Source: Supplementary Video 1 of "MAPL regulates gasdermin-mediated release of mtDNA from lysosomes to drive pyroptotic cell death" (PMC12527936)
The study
The authors force human cells to make extra MAPL, a SUMO ligase of the outer mitochondrial membrane already known to affect cell survival, and investigate how it acts on mitochondria, mitochondrial DNA (mtDNA) and cell death.

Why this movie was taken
It is part of the live imaging used to follow mtDNA and the mitochondrial network together. The cells are living U2OS (human osteosarcoma) cells that have expressed MAPL for 24 h, delivered by adenovirus. Green is PicoGreen, a dye that stains DNA; magenta is MitoTracker Deep Red, which labels mitochondria; where green and magenta overlap the image looks white. Spinning-disk confocal, 100x oil objective, 37 °C. It is a single small cropped field showing only part of a cell. The printed clock runs from 00:00 to 00:58, read as minutes:seconds; the methods give about 1.5 s per frame as typical, which fits 40 frames. No scale bar is visible in the frames seen, and the scale is not stated.

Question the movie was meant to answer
How do the DNA spots behave relative to the mitochondria over about one minute in a cell expressing MAPL?

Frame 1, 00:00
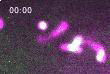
The mitochondria in this part of the U2OS cell are short, separate pieces, and their DNA is concentrated in a few places. In healthy cells mitochondria usually form a tubular network that keeps dividing and fusing, with mtDNA packaged by TFAM into many small nucleoids inside the matrix, spaced along the tubules. MAPL, sitting in the outer membrane, attaches SUMO to proteins; in other work it stabilises the fission GTPase DRP1 on mitochondria and is found in some mitochondria-derived vesicles. The movie asks whether excess MAPL changes where mtDNA sits, and whether it stays inside.

After 24 h of expression, PicoGreen fills much of a bent or branched mitochondrion and the end of a curved neighbour joined to it by a faint MitoTracker bridge, while a nearby rod has little DNA signal. Such large masses suggest clustered or enlarged nucleoids, although saturation could exaggerate their size. A small round body carries both dyes and stands apart from the rod; it could be a mitochondrial fragment, a DNA-carrying vesicle or a tubule seen end-on. Because every strong DNA spot overlaps MitoTracker, this frame gives no clear evidence of mtDNA free in the cytosol. One frame without a control cannot show that MAPL caused this state.

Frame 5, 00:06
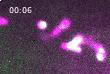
The mitochondria move and flex over these six seconds, but their DNA stays with them: every strong PicoGreen mass still overlaps MitoTracker, so no mtDNA is seen leaving. One mitochondrion pushes its tip into the field toward the small round body, probably hauled by motors on microtubules, with no DNA spot in the visible part.

In the branched mitochondrion, DNA signal comes to fill the lower arm by about three seconds and then holds. Nucleoids may have shifted within the matrix, or the arm tilted into focus. The mass in its curved neighbour now looks two-lobed, which fits two or more crowded nucleoids better than one giant one, though a single frame cannot settle it. The MitoTracker bridge between the two persists with varying brightness, suggesting a thin continuous tubule, although close contact would look similar.

The rod's faint tail brightens and then fades, more likely by leaving the focal plane than by fission. The small round body barely moves and keeps its DNA.

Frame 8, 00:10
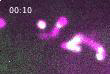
The rod-shaped mitochondrion does carry mtDNA. PicoGreen is faint and diffuse near its middle at first, then over about three seconds becomes a compact spot, small enough to be a single nucleoid or a tight pair. A nucleoid coming into focus as the rod swings more upright is the simplest explanation, since replication is far too slow, though local movement within the matrix is possible. The rod looks narrower at the spot. In other cells, fission often occurs beside nucleoids, but MitoTracker remains continuous here and nothing divides. The rod's faint tail is visible again, supporting the view that it had left focus rather than been cut off.

The bridge to the curved neighbour is now stronger and unbroken, favouring one continuous mitochondrion with its DNA crowded into two regions. The neighbour's mass stays two-lobed, strengthening the case for clustered nucleoids. The mitochondrion that had pushed in draws back slightly, mostly in the first second or so. All strong DNA signal, including that in the small round body, still overlaps MitoTracker, so no release is visible.

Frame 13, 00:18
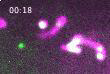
A DNA-positive particle lacking detectable MitoTracker leaves the tip of the branched mitochondrion, the first candidate for mtDNA outside the network. No such particle is seen at 00:12. At 00:13 it touches the tip, PicoGreen overlapping MitoTracker at the contact, and by 00:15 it is clear of it. It travels several mitochondrial widths, fastest at first, then nearly stops by 00:18. Because it still lacks MitoTracker when almost still, a delay between channels cannot explain the missing label.

That fast, one-way run suggests motor transport of a vesicle more than free diffusion of a nucleoid, though ejection or cytoplasmic flow is possible. Release from the tip is plausible but unproven: a PicoGreen-stained vesicle or lysosome could have entered focus while passing. The tip showed no DNA spot beforehand, and the parent mitochondrion keeps its large DNA masses, so any loss is small.

The curved neighbour's mass resolves into two spots, confirming clustered DNA, while the small round body keeps both dyes.

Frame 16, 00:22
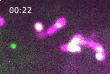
The DNA-positive particle stays outside the visible mitochondria and keeps moving away from the branched mitochondrion. It had only slowed at 00:18: it now covers a bit less than one mitochondrial width in four seconds, with small steps in much the same direction. Neighbouring mitochondria do not shift equally, so drift of the whole cell is unlikely. Slow motor transport or local cytoplasmic flow would fit, and biased diffusion is not excluded over so few steps. PicoGreen stays compact and bright, suggesting packaged DNA, perhaps a nucleoid, bare or inside a vesicle. Lack of MitoTracker does not prove it is membrane-free, since a depolarised fragment could also be dim.

Within the branched mitochondrion, the large DNA mass narrows in the middle into upper and lower lobes, supporting clustered nucleoids. The rod's nucleoid sharpens again, probably through refocusing. The small round body, still carrying both dyes, shifts toward the rod's faint tail by 00:22, but no fusion is visible.

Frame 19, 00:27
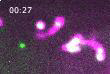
The DNA-positive particle reverses, turning back from its retreat toward the branched mitochondrion. It moves a little more than one mitochondrial width in about five seconds, slowing at the end, and still carries no visible MitoTracker. Most of its outward run is not retraced, so it stays in the cytoplasm, well clear of the network. The reversal makes steady outward transport or a constant cytoplasmic flow less likely. Vesicles carried by opposing kinesin and dynein motors often switch direction this way, but confined diffusion or local cytoplasmic mixing could also do so. Neighbouring mitochondria do not share the movement: the one at the edge of the field draws back the opposite way by 00:27.

The small round body keeps both dyes and stays separate from the rod's tail, so its earlier approach led to no visible fusion. The rod bends but carries its nucleoid with it. The large DNA masses stay inside the branched mitochondrion and its curved neighbour, and no DNA is seen leaving them.

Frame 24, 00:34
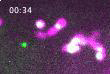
The DNA-positive particle stays in the cytoplasm and mostly pauses. It barely shifts from 00:27 to 00:33, then by 00:34 takes a step of less than half a mitochondrial width toward the branched mitochondrion, still without visible MitoTracker. Pausing between short steps would fit a vesicle briefly held on the cytoskeleton, or a particle confined by crowded cytoplasm; one small step cannot separate them. Its PicoGreen dims at 00:30 and then recovers, so its DNA is not being lost. The rod's tail also fades at 00:30–00:31 and returns, while the rod's nucleoid is at its brightest, so small changes of depth are the likely cause.

The rod's nucleoid stays compact where the thin shaft widens into the bulbous end, while the rod bends. The shaft shows no clear waist there, so this position gives little support for a constriction linked to the nucleoid, and the rod does not divide. The curved neighbour's DNA again resolves into two spots and its bridge persists. The small round body keeps both dyes, and no second particle leaves the network.

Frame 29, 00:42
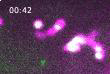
The DNA-positive particle breaks out of its pause and makes a second fast run through the cytoplasm. It first edges back, undoing most of its last small gain toward the branched mitochondrion. From 00:36 to 00:39 it covers nearly four mitochondrial widths in a straight line, faster in the second half, then stops abruptly and drifts back slightly along its path by 00:42. The run brings it nearer the branched mitochondrion, but they do not touch.

This pause-run-pause pattern weakens the idea of a particle trapped in crowded cytoplasm. It fits a vesicle engaging and releasing a cytoskeletal track, though local flow remains possible; nearby mitochondria do not share the movement. The particle still has no distinct MitoTracker signal. Its PicoGreen dims during the run, partly recovers, then dims again, which suggests depth changes more than steady DNA loss.

A short side branch becomes visible on the bridge to the curved neighbour by 00:40–00:42, probably a tubule tilting into focus, with no distinct DNA spot. At 00:39 the small round body's two signals separate slightly, but they overlap again by 00:40, so its DNA has not escaped. The large DNA masses also stay within mitochondria.

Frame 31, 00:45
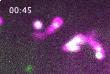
The DNA-positive particle turns away from the branched mitochondrion again and speeds up, covering nearly two mitochondrial widths in three seconds. It does not retrace its arrival: its slight backward drift at 00:42 followed the old path, but this retreat takes a new line well to the side of it. Its two steps lie almost in line, the first longer, and nearby mitochondria do not move with it, which supports a vesicle changing motors or cytoskeletal tracks, although local flow or chance diffusion could still produce such a short run. PicoGreen becomes faint and smeared at 00:43 and is brighter again by 00:45, so the DNA persists; rapid motion or a change in depth probably explains the dip. The particle still has no distinct MitoTracker signal.

The rod flexes and straightens, carrying its nucleoid with it. At 00:43 the nucleoid seems to sit at the rod's edge, but it is back inside by 00:45, so this is not release; movement between channel exposures could cause the offset. The other strong DNA signals stay within MitoTracker-positive bodies.

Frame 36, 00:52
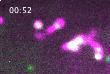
A second DNA-positive particle appears outside the visible mitochondria, at the field edge beside the curved mitochondrion's DNA-rich end. It is absent at 00:48 and present at 00:49. Its signal looks paler at 00:51–00:52, but no distinct MitoTracker signal rises above the surrounding haze. No bud or contact links it to that end, which keeps both DNA spots, so entry from outside the field or focal plane is likelier than release here.

The first particle stops its retreat and pauses, shifting only slightly. Its PicoGreen fades from 00:48 to 00:51 and spreads out as it does so, then brightens again at 00:52, which suggests a shift in depth or focus rather than DNA loss. The rod's tail brightens briefly at 00:48 and has dimmed again by 00:51 while the particle is still faint, so the two probably change depth independently.

The side branch on the bridge, already visible at 00:40–00:42, stands out more strongly at 00:48–00:49, still without a distinct DNA spot. This supports a tubule moving into focus more than new growth. The rod and small round body keep their DNA inside.

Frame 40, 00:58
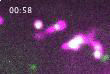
The second DNA-positive particle approaches the curved mitochondrion instead of leaving it. It moves inward from the field edge until, by 00:55–00:58, it lies against or just beside the DNA-rich end, without visible fusion or a distinct MitoTracker signal of its own. A particle arriving from elsewhere shows that closeness to a mitochondrion need not mean release, which weakens the case that the first one came from the branched mitochondrion's tip.

The first particle creeps about half a mitochondrial width toward the network, mostly by 00:55, then pauses; its PicoGreen dims and partly recovers, so its DNA persists. The rod's tail rounds into a bead at 00:54–00:57, joined to the rod by a dimmer neck. MitoTracker in the neck never falls to background, so this may be a constriction but is not a completed division.

The upper spot in the curved neighbour, the side branch and the rod's tail all weaken by 00:58, suggesting a depth change. The branched mitochondrion's two DNA lobes blur together, too briefly to prove nucleoid merger.

Over the minute, most mtDNA stays in mitochondria as clusters, while two mobile particles lie outside. Whether they are released nucleoids or DNA-carrying vesicles, and whether MAPL is responsible, needs membrane and nucleoid markers and a control.

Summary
Mitochondria normally keep their DNA in the matrix as TFAM-packaged nucleoids while the organelles move, divide and fuse. In this MAPL-expressing cell the visible mitochondria are short pieces, as expected from other work in which raised MAPL fragments the network [PMC4457424], and most mtDNA stays inside them for the whole minute. The branched mitochondrion and its curved neighbour hold large PicoGreen masses, which resolve into lobes or paired spots (00:18, 00:22, 00:45), so nucleoids are probably clustered. The rod carries one compact nucleoid, clear from about 00:10, and the small round body keeps both dyes. The rod's tail rounds into a bead on a dimmer neck at 00:54–00:57, but no mitochondrion visibly divides.

A DNA-positive particle without visible MitoTracker touches the branched mitochondrion's tip at 00:13, is more than three mitochondrial widths away by 00:15 and nearly stops by 00:18. It then creeps outward, reverses by 00:27, mostly pauses until 00:34, runs nearly four widths at 00:36–00:39, and retreats along a different line by 00:45 before pausing again. This stop-and-go movement suggests a vesicle carried by motors, although cytoplasmic flow remains possible. A second particle appears at the field edge at 00:49 and lies beside the curved mitochondrion by 00:58.

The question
Most DNA spots travel with the mitochondria that contain them, but two particles move separately from them. The movie answers the question partly. Frames from 00:00 to 00:58 show DNA held inside MitoTracker-positive bodies, while those from 00:15 onward clearly show the first particle outside the visible network. Contact and separation at 00:13–00:15 make release plausible but do not prove it: no spot marked the tip beforehand, and a passing vesicle would look similar. The movie cannot show whether the particles contain mtDNA, are enclosed by membrane, or result from MAPL, because it has no nucleoid or membrane marker and no control.

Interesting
The first particle alternates fast runs, pauses and reversals (00:13–00:45), unlike its mitochondrial neighbours. It may be a DNA-carrying vesicle, possibly endolysosomal; confidence is moderate. In another movie of this study a DNA particle without MitoTracker joins a dextran-labelled lysosome, and damaged mtDNA can pass to endosomes in other cells [PMC9640553]. Live TFAM, outer-membrane and LAMP1 markers would identify it, and brief nocodazole treatment would test whether it needs microtubules.

The second particle moves toward the curved mitochondrion and lies against or beside it (00:52–00:58). DNA particles may dock on mitochondria as well as leave them, but chance proximity is likely, so confidence is low. Longer 3D imaging with photoactivatable TFAM would reveal where particles originate and whether contacts last.

DNA is shared unevenly: the branched mitochondrion holds large masses, whereas the rod has a single nucleoid, sitting where its thin shaft widens (00:34). In other cells enlarged, clustered nucleoids follow impaired fission [PMC8610998], so finding them in short mitochondria is notable. Segregation of nucleoids may lag behind fission, or focus and saturation may exaggerate the masses. Confidence is moderate for clustering and low for its cause. Super-resolution imaging of TFAM and DRP1, with control and ligase-dead MAPL, could test this.

